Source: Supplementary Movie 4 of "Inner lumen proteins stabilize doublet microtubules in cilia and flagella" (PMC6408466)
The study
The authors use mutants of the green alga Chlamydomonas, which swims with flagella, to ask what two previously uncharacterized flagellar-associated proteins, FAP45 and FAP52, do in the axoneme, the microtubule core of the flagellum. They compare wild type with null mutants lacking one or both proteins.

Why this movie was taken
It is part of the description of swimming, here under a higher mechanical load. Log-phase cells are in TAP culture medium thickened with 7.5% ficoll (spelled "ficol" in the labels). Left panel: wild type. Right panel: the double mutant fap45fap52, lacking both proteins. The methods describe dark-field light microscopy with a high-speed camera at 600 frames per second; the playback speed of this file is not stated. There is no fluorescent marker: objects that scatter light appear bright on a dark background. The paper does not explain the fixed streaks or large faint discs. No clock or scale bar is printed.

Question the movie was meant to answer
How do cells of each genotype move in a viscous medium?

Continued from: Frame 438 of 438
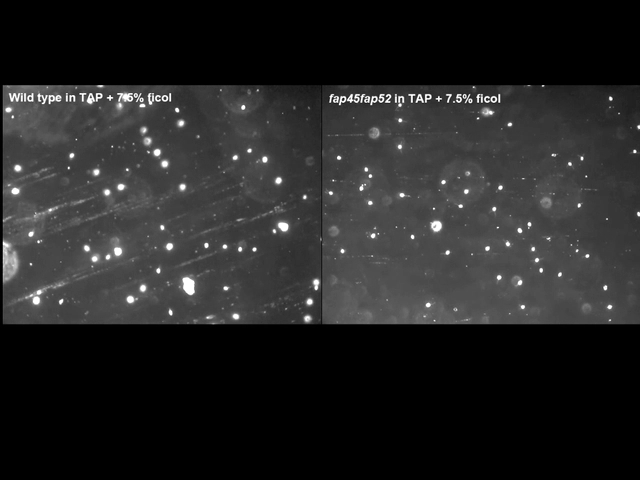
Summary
Chlamydomonas swims by beating two flagella. Dynein motors slide the nine doublet microtubules of each axoneme, and regulated sliding becomes bending. In ficoll each stroke meets more drag, and without inertia a cell advances only while its flagella thrust. No time scale is given, so times are frame numbers.

By frame 46 many wild-type cells were swimming on separate headings, and they continued to frame 438. Their paths weave gently, about once every 17-19 frames, as expected of cells rolling along a helix [PMC7617974]. They curved, changed depth, and sometimes paused or turned. Most close encounters ended in clean separation (frames 169, 296, 438). Some cells, including the clump, stayed fixed, and several others crept slowly in a shared direction, probably by drift. The row of four I called still moves this way over the whole movie.

In *fap45fap52* two cells clearly travelled. The lower kept a slow, even pace until it left the field near frame 237; the upper moved with pauses and depth changes until about frame 409. The rest held position or crept. Many of the creeping cells show thin projections, probably flagella.

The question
In viscous medium, many wild-type cells swim along smooth, independent paths, often crossing several body widths between successive views (frames 46, 134, 261, 360). Almost all *fap45fap52* cells show little net travel: among tracked stretches of cell-sized objects, about half in the wild type show clear travel, against about 2% in the mutant. The steadier mutant mover goes at roughly half the typical wild-type swimming speed. Comparing frames 169, 261, 396 and 438 shows wild-type positions reshuffled while the mutant pattern is nearly preserved.

The movie answers how the cells move clearly in qualitative terms, but only partly overall. It gives no calibrated speeds or beat patterns and shows one field per genotype. It does not show thin medium, but the companion movie in TAP alone does: there most double-mutant cells travel, at least as often as wild type. The failure seen here therefore appears with the added load rather than being a general loss of swimming, allowing for possible differences in scale or playback between movies.

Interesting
1. Many non-travelling mutants turn slowly on the spot, and several creep one to three body widths over the whole movie, with thin projections that hold nearly the same angle over successive frames (frames 1-6, 236-253). About two-thirds of the creepers shift the same way, so shared drift contributes, but others wander in different directions. Motionless mutants and the drifting wild-type cells show no such projections. This favours feeble or stalled bending over firm adhesion in the creeping cells; gliding on glass, driven by intraflagellar transport [PMC3679542], is also possible. Confidence: high for the creep, moderate that the projections are flagella, low for the mechanism. Test: high-magnification beat recordings, imaging away from glass, and blocking intraflagellar transport.

2. One mutant keeps moving for most of the movie while its neighbours hardly travel, and can be followed as one cell throughout. Cells lacking both proteins may differ in axoneme integrity, flagellar length or activity. Confidence: high that it is one cell, low for the cause. Test: measure flagella and waveform of single tracked cells across ficoll concentrations.

3. Some wild-type swimmers halt or turn without an obvious collision (frames 188, 226, 380). Their two flagella may lose synchrony or pause under load. Confidence: low, since tilting through depth looks similar. Test: three-dimensional tracking with simultaneous flagellar imaging, with and without ficoll.

